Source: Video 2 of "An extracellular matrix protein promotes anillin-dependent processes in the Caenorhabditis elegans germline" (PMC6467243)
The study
The authors use live confocal imaging, RNAi and mutants in C. elegans hermaphrodites to ask whether the secreted extracellular matrix protein HIM-4 (Hemicentin) influences the intracellular scaffold protein anillin (ANI-1) in the germline, both at the rachis bridges and in dividing germ cells.

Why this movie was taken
It is one of a set of fluorescence recovery after photobleaching (FRAP) experiments comparing how mobile several GFP-tagged proteins are at the rachis. Here an anaesthetised young adult expresses GFP::HIM-4 (labelled HIM-4::GFP in the frames), apparently without gene depletion. GFP reports where HIM-4 is. A region of the rachis, in the mitotic zone according to the text, is bleached with a laser and single-plane spinning disk images follow. The left panel is grayscale (GFP bright); the right appears to be the same view inverted (GFP dark). The clock runs from 0 to 606 s over 203 frames, about 3 s per frame, although the methods state 20-s intervals. The methods mention two pre-bleach frames; the bleach time and position are not marked in the frames shown. No scale bar is visible.

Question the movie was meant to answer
Does GFP::HIM-4 fluorescence return to the bleached region during filming, and if so how much and how fast?

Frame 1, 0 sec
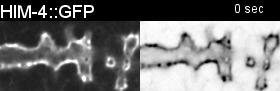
The rachis, the shared cytoplasmic core of the hermaphrodite gonad, runs lengthwise through this optical section, with mitotic-zone germ cells packed around it. Each germ cell normally stays open to the core through a rachis bridge, a stable actomyosin-rich ring scaffolded by ANI-1, so the tissue is a syncytium. GFP::HIM-4 outlines the rachis almost continuously, with brighter beads and thicker stretches along the lining. The surrounding germ cells are only faintly visible as dark areas, and the lining bulges outward between them in peaks and pockets.

HIM-4 is known as a secreted matrix protein, so its presence along this lining is striking, but light microscopy cannot show which side of the membrane it occupies. The weaker haze inside the core could be protein in the rachis cytoplasm or blur from the lining above and below. Small rings and loops beyond the main tube are probably cuts through bridges or side branches of the rachis that curve out of the plane.

No clear bleached gap interrupts the lining, so this is probably a pre-bleach state; fainter stretches may be tilted membrane or bridge openings. Bleaching will ask whether HIM-4 here exchanges with unbleached protein or is held in place.

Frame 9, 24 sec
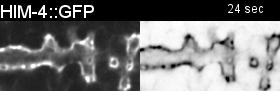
The laser has destroyed GFP on one stretch of the rachis lining without visibly disturbing the tissue, and HIM-4 has not refilled it so far. The movie marks the bleach spot at 6 s, on the bright arch where a single germ cell appears to border the core. By 9 s the arch's crest keeps only about a seventh of its former brightness, over a gap somewhat more than half that cell's width, while the pocket and most of the side branch flanking it keep their signal and shape. The movie therefore opened before the bleach.

From 9 to 24 s the gap stays dark and its edges do not visibly creep inward. A protein diffusing freely along the membrane would probably begin blurring those edges within this time, so most of the labelled HIM-4 here looks anchored, perhaps within a matrix or other stable assembly, though 15 s cannot exclude slow exchange. The haze in the adjoining core also falls to under half at the bleach and remains weak, while haze in the core farther away does not fall. That fits bleaching of slowly exchanging lining above and below focus, or a bound pool, better than draining of a freely mixing soluble pool.

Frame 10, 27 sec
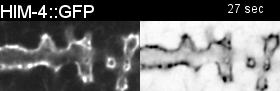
HIM-4 still does not refill the bleached arch. The lining bordering that germ cell remains dark, and the cut ends of labelled lining on either side stay sharp and about as far apart as before. Three more seconds add little to the case for anchoring, but nothing weakens it.

What did happen is that the whole germline slid a small distance along its long axis, by less than a germ cell's width. The rachis lining, its side branches, the separate rings and the gap all moved together without visible stretching, so this is not contraction of the rachis or flow of HIM-4 along it. The cause is probably a slight movement of the anaesthetised worm or stage drift, though a tug from elsewhere in the gonad is possible. The dark stretch travelled with the tissue, so recovery has to be judged relative to the flanking lining: a fixed measuring spot could pick up unbleached HIM-4 and mimic recovery.

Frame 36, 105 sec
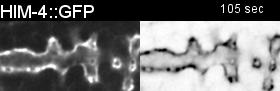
HIM-4 begins to return to the bleached arch, but only slightly. About 100 s after the laser hit, the crest over that germ cell has risen by some 5% of the brightness it lost, just enough to draw a faint edge against the hazy core. The neighbouring pocket and side branch keep their bright lining. Fast exchange with a soluble pool, or free diffusion along the membrane, should by now have filled much of the gap or blurred its edges. Most HIM-4 here is therefore probably held in a stable assembly, with a small part being replaced slowly. A gradual change of focus could add to so small a gain.

The germline slides back along its axis after the step at 27 s, in small steps until about 45 s and again from about 81 s. It also drifts sideways, the rachis peak more than the separate ring, so the tissue is turning slightly. Over the same period a faint tail starts to show beyond the pocket, between germ cells; tilt probably exposes an existing fold, though the pocket could be deepening. The lining on the opposite wall looks slightly crisper by 93–105 s, which is better read as tilt or focus than as new HIM-4 arriving.

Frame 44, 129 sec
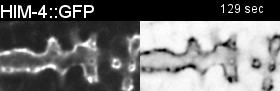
HIM-4 leaves the bleached arch mostly empty about two minutes after the laser hit. The crest over that germ cell remains a faint edge against the hazy core, with about 7% of the lost signal back, and these 24 s add no clear step to the slow rise. The flanking pocket keeps its labelled lining with no visible advance into the gap. This supports a largely immobile pool with slow exchange.

Unbleached HIM-4 also holds its pattern: beads along the lining, the thick junction on the side branch and the separate rings persist from frame to frame. That suggests the protein is organised in lasting local accumulations, although steady patterns alone could also hide balanced exchange; the bleached gap is the stronger evidence.

The lining on the opposite wall does not keep brightening, so its earlier gain fits a focus change better than steady delivery of HIM-4. The germline moves very little here.

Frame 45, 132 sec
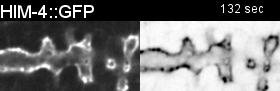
The germline makes another abrupt slide along its long axis, by roughly a quarter of a germ cell's width in about 3 s after a nearly still period, in the same direction as the slip at 27 s. The rachis peak, the side branch, the separate ring and the looped profiles all move by almost the same amount and keep their spacing, so the rachis is carried along rather than contracting or stretching. A brief movement of the incompletely paralysed worm, a tug from the somatic gonad or a stage shift could each do this; the frames cannot tell them apart.

HIM-4 gains nothing measurable in the bleached arch within these 3 s. The labelled ends flanking the germ cell stay just as far apart and the membrane between them stays faint, so the gap travels with the lining. A small ring with a dark centre beside the side branch also rides along intact. It may be a rachis bridge seen nearly face-on, which would fit HIM-4 lining bridge openings, but its identity is uncertain.

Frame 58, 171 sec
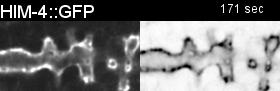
HIM-4 is returning slowly to the bleached arch. Almost three minutes after the laser hit, about 10% of the lost signal is back, and the crest over that germ cell is a thin edge, still far dimmer than its flanks. The gain is small but steady and larger than frame-to-frame flicker. The brightening lies along the crest itself, while the labelled lining of the pocket stops at about the same point as before, so slow local delivery fits better than a front spreading from the pocket. Most of the pool remains best explained as immobile on this timescale.

The germline is almost still from about 138 to 162 s, then slips slightly back along its axis by 171 s, carrying the peak, side branch, small ring and gap together. This again looks like passive displacement. The faint tail beyond the pocket grows a little clearer, and the separate looped profile changes outline while its neighbours keep theirs. Both probably reflect curved membrane crossing the optical section at a slightly different level, rather than HIM-4 reorganising.

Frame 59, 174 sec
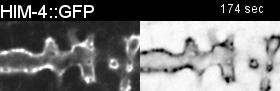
The germline slips again along its long axis, continuing the movement that began by 171 s. The rachis peak, the pocket, the side branch and the separate small ring all move the same way by a similar small amount, less than a tenth of a germ cell's width, and their spacing holds. The tissue is therefore still being carried passively, probably by slight worm movement or stage drift, rather than the rachis contracting.

HIM-4 on the bleached arch does not change measurably in these 3 s. The crest over that germ cell holds the weak signal it had regained, and the labelled lining of the side branch still ends abruptly at the edge of the germ cell. So short an interval adds little about turnover, but the partly refilled crest moving with its flanking lining supports the earlier reading that HIM-4 stays attached to the rachis surface as the tissue shifts.

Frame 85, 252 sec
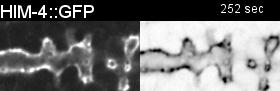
HIM-4 keeps returning to the bleached arch at a slow, even pace. About four minutes after the laser hit, roughly 14% of the lost signal is back and the crest is a continuous, weak line over the germ cell, while the unbleached lining elsewhere gains little or nothing. The pocket's labelled lining has not advanced into the gap, so lateral spread from that side must be very limited. The crest brightens along its length, which fits slow delivery or exchange there, although a gradual change of focus may add to it. The greater part of the pool still looks immobile.

The dim patch of core beside the arch has refilled only slightly. This fits slowly exchanging lining out of focus better than a freely diffusing cytoplasmic pool, which should have mixed by now.

The germline reverses and creeps along its axis mainly between about 186 and 219 s, then nearly stops. Its peaks, branches and rings keep their spacing, again suggesting passive displacement. The faint tail beyond the pocket reaches a plateau late in this interval, so whatever tilt or fold exposed it has largely finished.

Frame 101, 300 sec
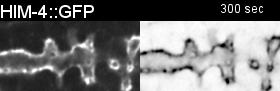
HIM-4 on the bleached arch holds what it had regained, about 15% of the lost signal nearly five minutes after the laser hit, with little further gain in these 48 s. The crest over that germ cell is a weak but continuous line, and the labelled lining of the pocket shows no advance into it. This again favours HIM-4 held mostly in a stable assembly with slow delivery or turnover.

The unbleached small ring beside the side branch keeps its dark centre, its width and an uneven wall with a brighter bead on the same side. If it is a rachis bridge seen face-on, its opening is neither closing nor widening detectably, and HIM-4 is not evening out around the rim. That pattern fits local anchoring, though balanced exchange could preserve it too.

The germline creeps slowly along its axis, then slips slightly further between 291 and 300 s. The rachis, rings and gap travel together, so passive displacement remains the likeliest reading.

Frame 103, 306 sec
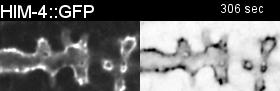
The germline reverses abruptly and slips along its long axis, opposite to its creep up to 300 s: about a fifth of a germ cell's width in the first 3 s, then roughly half as far in the next 3 s. This is the same direction as the sudden slips at 27 and 132 s. The rachis peak, pocket, side branch and small ring keep nearly the same spacing, so the tissue is again being carried passively, probably by slight worm movement or drift, rather than contracting.

The slide brings the whole separate loop into view, and HIM-4 lines it as a closed teardrop that tapers toward a small ring. Its interior is hazier than the neighbouring germ cells and closer to the core, which supports the earlier guess that it is a rachis branch or large opening cut across, though this one plane cannot show the connection.

HIM-4 on the bleached arch keeps its weak, partly recovered line between the labelled pocket and side branch. Six more seconds add little about turnover.

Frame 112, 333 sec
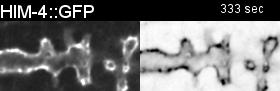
HIM-4 on the bleached arch stays at about 15% of the lost signal five and a half minutes after the laser hit. The crest is a thin, continuous line over that germ cell, much weaker than the pocket on one side and the side branch on the other. The unbleached lining shows no obvious fading, so ongoing loss of GFP during imaging is not hiding a large recovery.

HIM-4 also keeps fine structure within the hazy core. A dark spot at the base of the rachis peak and a faint dark-centred loop near the side branch persist and travel with the tissue. They may be bridge openings in lining just out of focus, or internal compartments. Their persistence argues against the haze being entirely a freely mixing soluble pool.

The germline stays nearly still until about 327 s, then slides back along its axis in two small steps by 333 s, with its spacing preserved, again probably passively.

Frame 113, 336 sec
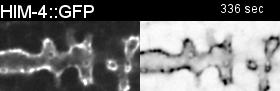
The germline slips once more along its long axis, by roughly a tenth of a germ cell's width in 3 s, continuing the small steps seen by 333 s. The rachis peak, pocket, side branch, small ring and teardrop loop shift together with little change in spacing. The tissue is therefore still being carried passively, probably by slight worm movement or drift, and the rachis is not contracting.

HIM-4 on the bleached arch shows no clear further gain in these 3 s: its crest remains a weak, partly recovered line between the brighter flanks.

The dark spot at the base of the rachis peak and the faint loop near the side branch ride along and keep their dark centres, so they belong to the tissue rather than to noise. The slide also brings a small dark-centred loop into view on the rachis lining farther from the gap. It may be another bridge opening rimmed by HIM-4, but it was carried in rather than newly formed.

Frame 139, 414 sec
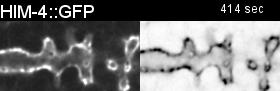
HIM-4 resumes its slow return to the bleached arch. Almost seven minutes after the laser hit, about 18% of the lost signal is back, and a thin, unbroken line now follows the crest over that germ cell, still less than half as bright as before the bleach. The pocket's bright lining shows no steady advance inward. Slow delivery along the crest fits this better than spread from the pocket, while most of the pool remains fixed.

The germline rocks instead of creeping one way: it slides along its axis until about 345 s, drifts back until about 393 s, then partly reverses again. Its spacing changes little, so passive movement still fits better than rachis contraction or flow.

The faint loop at the base of the side branch sharpens into a clear dark-centred ring by 402–414 s, and the profile beyond the teardrop loop rounds into a closed outline. Both probably reflect a small focus or tilt change bringing existing HIM-4-lined openings or branches into the section, though slow local reshaping is possible.

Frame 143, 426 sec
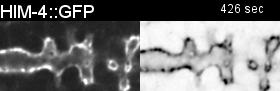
HIM-4 on the rachis does not visibly reorganise over these 12 s. The bleached arch keeps its thin, partly recovered line, at about a fifth of the lost signal some seven minutes after the laser hit, with no measurable gain over so short an interval.

The unbleached lining near the thick junction shows how stable the pattern is. HIM-4 keeps the same dense bead where the strands meet, with the same small separate accumulations and narrow unlabelled spaces beside it. This fits locally anchored protein, although balanced exchange could look the same.

The dark-centred ring at the base of the side branch, which had sharpened by 414 s, varies in clarity and is less distinct again by 426 s. That favours the focus or tilt explanation over an opening being reshaped. The germline is nearly still, shifting only very slightly along its axis with its spacing intact, so the rachis shows no contraction.

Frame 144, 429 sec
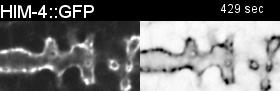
The germline slips along its long axis again after the nearly still period, by about a twentieth of a germ cell's width in 3 s. The rachis peak, pocket, side branch, small ring and teardrop loop move in the same direction with their spacing essentially unchanged. The rachis is therefore being carried passively, probably by slight worm movement or stage drift, and is not contracting.

HIM-4 on the bleached arch keeps its weak, partly recovered line, which travels with the brighter flanks. Three seconds add little about turnover.

The ring at the base of the side branch regains its dark centre and hazy rim in this single step, after blurring by 426 s. A change that comes and goes this fast, alongside a tissue slip, fits a pre-existing HIM-4-rimmed structure moving slightly in and out of the focal plane better than a bridge opening or closing, although noise may contribute.

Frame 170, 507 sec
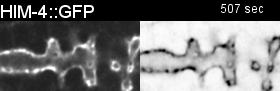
HIM-4 goes on returning to the bleached arch over these 78 s. About eight and a third minutes after the laser hit, some 23% of the lost signal is back and a continuous line joins the pocket to the side branch over the germ cell. The gain is well above the flicker, and it comes while the unbleached lining slowly fades, so brighter imaging cannot explain it. Nearby, the dense unbleached lining just before the pocket keeps its abrupt end, so HIM-4 is not visibly spreading along the membrane from there. Slow exchange or delivery of a minor fraction, onto a long-lived anchored assembly, fits best.

The germline slides about a tenth of a germ cell's width along its axis, mostly by 456 s, then nearly stops apart from a small forward-and-back shift near 490–505 s. Peaks, branch and rings essentially keep their spacing, fitting passive movement. The dark spot at the base of the rachis peak grows less distinct, while the pocket tip looks slightly more divided by 495–507 s; both probably reflect a small change in focus or tilt, although slight local reshaping is possible.

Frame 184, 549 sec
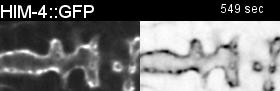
HIM-4 holds the partial recovery of the bleached arch at about 23% of the lost signal, nine minutes after the laser hit, with little change during this interval. A thin, continuous line follows the germ cell between the pocket and the side branch. It looks slightly beaded at 543 s and softer at 549 s, when the whole tissue blurs, so that variation is focus or motion. The dense unbleached lining before the pocket still ends abruptly, which again favours mostly anchored protein with slow turnover.

The germline slides along its axis mainly between 513 and 522 s, creeps on until about 543 s, then slips back slightly. This time the rachis peak and pocket move farther than the side branch, and the separate ring moves least, so the tissue is slightly compressed rather than carried rigidly. A slight bend or squeeze from the worm probably explains this, though weak germline contraction is possible.

The dark spot at the peak's base becomes distinct again, while the small ring and the teardrop loop's wall soften by 549 s, supporting the focus or tilt explanation over reshaping.

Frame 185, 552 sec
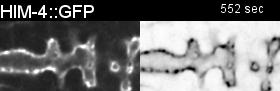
The germline springs back along its axis, continuing the reversal that began by 549 s, by about an eighth of a germ cell's width in 3 s. The rachis peak moves marginally farther than the side branch and the small ring. Because the peak is now moving away from the ring, their spacing widens slightly and eases part of the earlier compression. A quick, partial release fits a brief bend or twitch of the worm acting on an elastic tissue better than sustained rachis contraction, although the force itself is not visible.

HIM-4 on the small ring and teardrop loop becomes crisp again, with clear dark centres, as the tissue moves. This confirms that their softening by 549 s was a focus or tilt effect.

HIM-4 keeps its weak but continuous line over the bleached arch. The line, including a slightly brighter spot on its side-branch shoulder, sharpens with everything else in this step, so this sudden crispness is not a burst of new recovery.

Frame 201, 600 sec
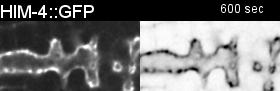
HIM-4 has partly returned to the bleached arch almost ten minutes after the laser hit: about a quarter of the lost signal is back, and an unbroken line follows the germ cell from pocket to side branch. The further gain in these 48 s is small. The dense lining before the pocket keeps its abrupt end, and the adjoining core stays dim. Near the end of filming, HIM-4 at the rachis therefore looks mostly immobile, with a minor fraction replaced over minutes. It is probably held in a long-lived assembly, though turnover over hours remains untested.

The germline slides along its axis again after the rebound at 552 s, by about an eighth of a germ cell's width, then nearly stops by about 590 s. The rachis peak, side branch and separate ring advance nearly in step, and their spacing hardly changes. The tissue therefore moves almost as one piece, most simply carried by slight worm movement or drift, although weak germline contraction is not excluded.

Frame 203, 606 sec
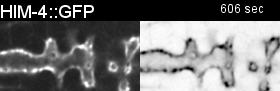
HIM-4 ends the movie having only partly refilled the bleached arch, with about a quarter of the lost signal back some ten minutes after the laser hit. A thin, continuous line follows the germ cell between pocket and side branch, still under half its former brightness, and the dense lining before the pocket still stops abruptly. These last 6 s add little on their own, but the whole record fits a mostly immobile pool, probably anchored in a long-lived matrix-like assembly, with a minor part exchanging over minutes. It cannot show which side of the membrane HIM-4 occupies, where the returning protein comes from, or whether the rest turns over in hours.

The germline slips back along its axis by about a seventh of a germ cell's width in 3 s, then somewhat less than half as far in the next 3 s. The peak, side branch and separate ring move together with their spacing nearly kept, so this is passive displacement, in the same direction as the earlier abrupt slips. Fine structure softens during the faster step; the dark spot at the peak's base and the side-branch ring then sharpen, again fitting motion or focus rather than reshaping.

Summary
In the C. elegans germline, germ cells surround a shared cytoplasmic core, the rachis, and normally open into it through stable actomyosin bridges. At 0 s, GFP::HIM-4 outlines this core, its branches and several separate ring-like profiles, with brighter beads along the lining. The laser, marked at 6 s, bleaches the lining over one germ cell to about a seventh of its brightness. HIM-4 then returns slowly: nothing clear by 24 s, a faint edge by about 105 s, and a thin unbroken line over the cell by 414 s that is still far dimmer than before. The pocket's unbleached lining does not advance into the gap. Beads, rings and loops largely persist, so most HIM-4 is probably held in a long-lived assembly, as expected of a matrix protein, with a minor part exchanging over minutes. The side of the membrane it occupies is unresolved.

The germline also slips along its axis. The abrupt slips, at 27, 132, 303–306, 549–552 and 603–606 s, all go the same way, and slower slides between them mostly bring it back. Spacing is mostly preserved, but the distance between the rachis peak and the separate ring shortens by about 4% over the movie, most clearly by 543 s, and eases only partly at 552 s. Over the first two minutes the tissue also drifts sideways and turns slightly. Slight worm movement or stage drift probably explains most of this, although weak germline contraction is possible.

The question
Yes, GFP::HIM-4 returns, but slowly and only in part. Measured along the moving crest, about 5% of the lost signal is back at 105 s, 10% at 171 s, 15% at 300 s, 18% at 414 s, 23% at 507 s and 25% at 600 s. Correcting for the roughly 10% fading of unbleached lining gives nearly 30% at the end. The true fractions are probably somewhat lower, because the arch was near display saturation before the bleach. There is no clear plateau by the end, so no half-time or final mobile fraction can be given. A slow focus or tilt change may add to the rise, but cannot easily explain a gain that continues through back-and-forth slides while unbleached lining fades. In the same study's movie of GFP::ANI-1, about half returned within five minutes, so HIM-4 is much less mobile than ANI-1 in these two recordings. In another study, ANI-2 on the rachis was also mostly immobile, with about 29% mobile [PMC6224597]. The clock conflicts with the stated 20-s interval, so absolute rates carry that uncertainty.

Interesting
First, the pocket beside the bleached arch gains a faint tail running outward between germ cells, which strengthens mainly up to about 220 s. HIM-4-lined membrane may be folding deeper, but the tissue turns slightly during the first two minutes, so tilt may reveal an existing fold. I have low confidence in reshaping; z-stacks with a membrane marker, with and without bleaching, would test it.

Second, HIM-4 rims dark-centred rings within and beside the rachis. Some may be bridges seen face-on. Their persistence is clear, their identity uncertain. Imaging with tagged ANI-1 and a membrane marker in three dimensions would decide, and bleaching half a ring would test exchange around the rim.

Third, the returning HIM-4 appears along the crest rather than as a front from the pocket, while the core beside the arch falls to under half at bleaching and refills only slightly. The source could be slow exchange with dilute soluble protein, new secretion, or lining sliding in from above or below the plane; my confidence in any one is low. The lasting dimness of the core suggests its haze is mostly out-of-focus lining or a bound pool. Bleaching a longer stretch in three dimensions, bleaching only the core, or localising HIM-4 by immuno-electron microscopy would separate these.

